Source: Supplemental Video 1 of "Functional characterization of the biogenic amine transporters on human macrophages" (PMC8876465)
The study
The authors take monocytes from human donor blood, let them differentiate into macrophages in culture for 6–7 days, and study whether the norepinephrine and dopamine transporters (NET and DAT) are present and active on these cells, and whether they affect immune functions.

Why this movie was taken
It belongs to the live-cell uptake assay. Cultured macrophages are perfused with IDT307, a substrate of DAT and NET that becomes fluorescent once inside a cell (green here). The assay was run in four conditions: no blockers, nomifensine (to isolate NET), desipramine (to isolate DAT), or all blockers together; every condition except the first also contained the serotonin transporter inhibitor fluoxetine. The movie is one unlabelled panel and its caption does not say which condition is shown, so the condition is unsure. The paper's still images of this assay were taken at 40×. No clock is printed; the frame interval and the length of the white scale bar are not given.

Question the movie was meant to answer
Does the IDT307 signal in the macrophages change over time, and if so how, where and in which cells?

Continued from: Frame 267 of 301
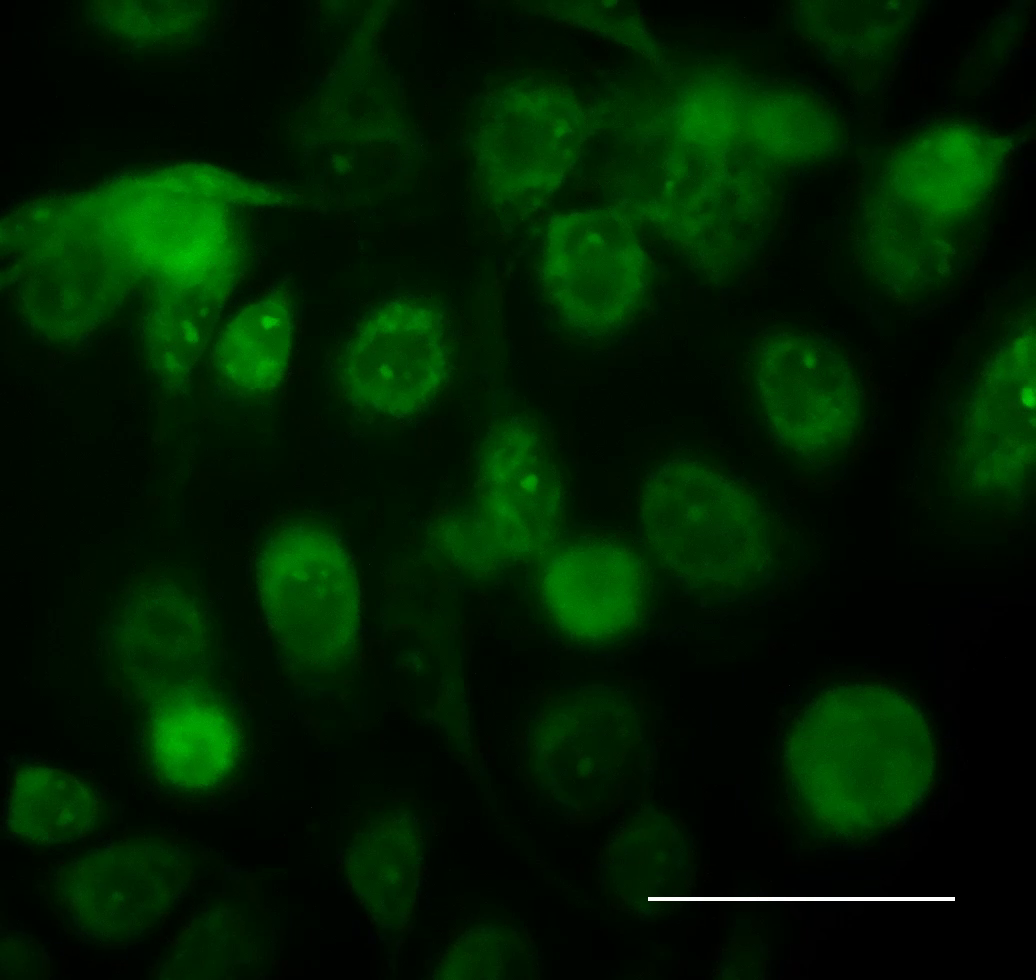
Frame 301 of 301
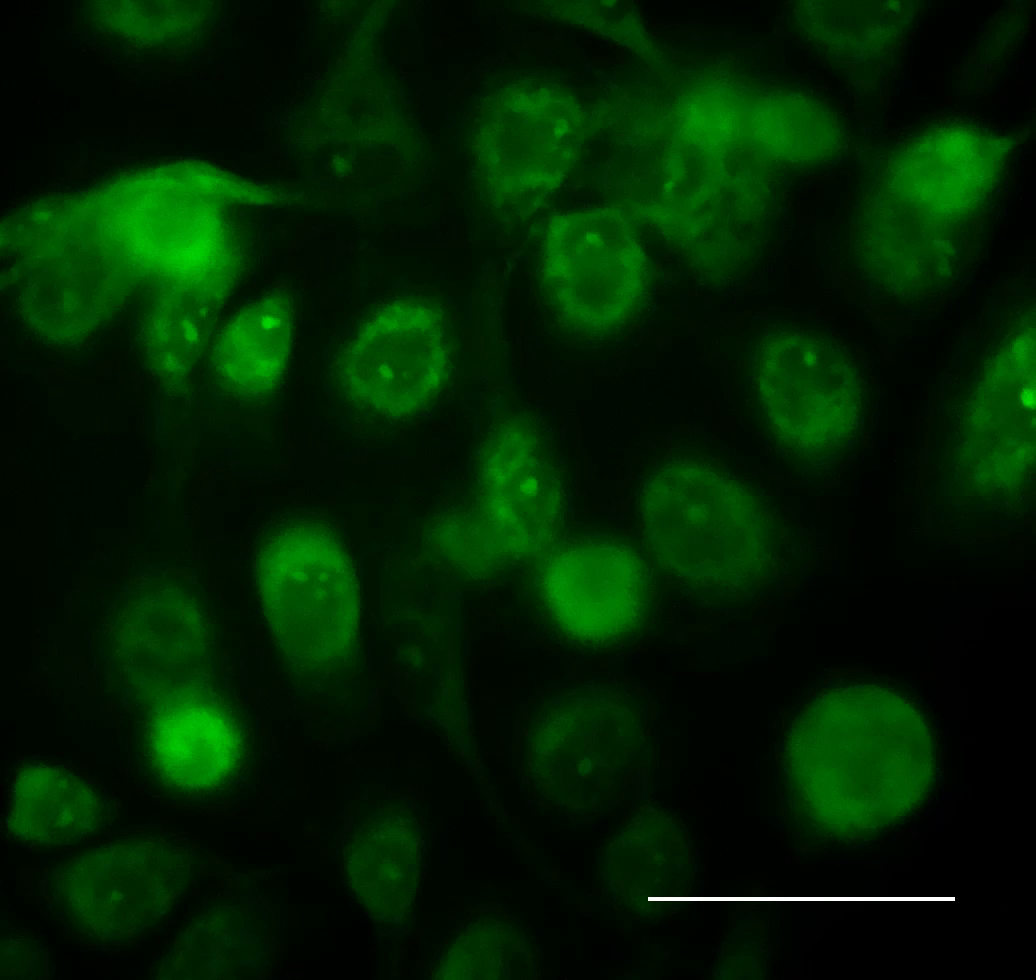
The macrophages are still taking up IDT307 when the movie ends. After the brief pause at the refocusing, cells gain a further 9–16% to frame 301, spread and round cells and the dim spindle-shaped ones alike. The slope has eased to about two-thirds of each cell's fastest, but it has not flattened, so entry still exceeds loss and no balance has been reached. The easing may mean that binding sites are beginning to fill or that the cation is weakening the mitochondrial potential, as MPP⁺ does in other cells (PMC6107127); bleaching could also slow the apparent gain.

The beaded rim of the oval cell next to the small tapered one persists and sharpens a little, so it is a real cytoplasmic structure, probably mitochondria-rich, that the earlier refocusing revealed. The nuclear spots also hold their places, still favouring nucleoli.

Across the movie, IDT307 signal stays flat at first, creeps up from about frame 50, then climbs almost linearly from about frame 120 in nearly every cell. The cells reach unequal levels, with dye in both cytoplasm and probable nucleoli, while they remain attached. That supports uptake of the substrate by these macrophages, but assigning it to NET or DAT requires comparison with the blocker conditions.

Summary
These human macrophages take up IDT307, a cationic stand-in for norepinephrine and dopamine. NET or DAT would carry such a substrate inward using the sodium gradient. Once inside, IDT307 fluoresces when bound, so signal reports net entry plus binding. No clock or interval is given, so times are frame numbers.

From frame 1 to about 49 the cells hold only a weak, steady glow, probably mostly autofluorescence. A slow gain begins at about frame 50, nearly together in most cells. Between about 110 and 125 the rise becomes about five times steeper, again in nearly all cells at once, which suggests a shared cause such as more dye arriving in the perfusate. By 153 many cells show discrete spots inside a darker nuclear area, probably RNA-rich nucleoli. Cytoplasm and spots gain almost linearly, fastest at about 165–230, as entry and binding outpace loss. At 261–264 a focus shift briefly interrupts the rise and reveals a beaded perinuclear rim, probably mitochondria-rich. The gain then continues to 301 at about two-thirds of its fastest rate, without a plateau. Cells stay attached, without gross swelling or blebbing.

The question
Yes, the signal changes: the macrophages stay at baseline to about frame 49, gain weakly to about 110, then brighten strongly and almost linearly to the end. Every cell followed gains, including spread, round and spindle-shaped ones, but to unequal levels: most end at about three to eleven times their starting signal. The initially brightest compact cell gains last and proportionally least, and cells almost invisible at first gain proportionally most. Signal fills the cytoplasm and concentrates in probable nucleoli, clearest from 153. The rise, pattern and gain are answered clearly. True rate is not, because the interval is unknown and sharper focus exaggerates some detail. Where uptake would level off is not answered, because the movie ends first. Whether NET, DAT or another cation carrier is responsible is not answered, because the blocker condition is unknown and there is no comparison here.

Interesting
1. Stable spots lie in darker nuclear areas of many cells (153–301). The same kind of dye accumulates in nucleoli of other cells (PMC6107127), so total brightness would mix transport with binding capacity. Fairly sure; test with fibrillarin staining, and RNase treatment of fixed, permeabilised cells loaded with the dye.

2. The oval cell next to the small tapered one starts brightest in the middle and ends with a beaded bright rim around a darker nucleus (rim brighter than nucleus from about 172, beaded at 267–301). Mitochondrial potential may concentrate the cation, so respiratory state would alter apparent uptake; FCCP lowers accumulation of MPP⁺ in other cells (PMC6107127). Moderately sure; test with a spectrally separate mitochondrial dye and by adding FCCP, while monitoring plasma-membrane voltage.

3. Nearly all cells start at about frame 50 and speed up together at about 110–125, yet their slopes differ several-fold. The shared timing probably comes from dye delivery, and the different slopes from carrier levels, activation state or simply cell thickness. Moderately sure of the first, unsure of the second; test with an inert tracer in the perfusate, and with confocal, volume-normalised uptake rates in cells later stained for NET, DAT and organic cation transporters, with each blocker applied separately.

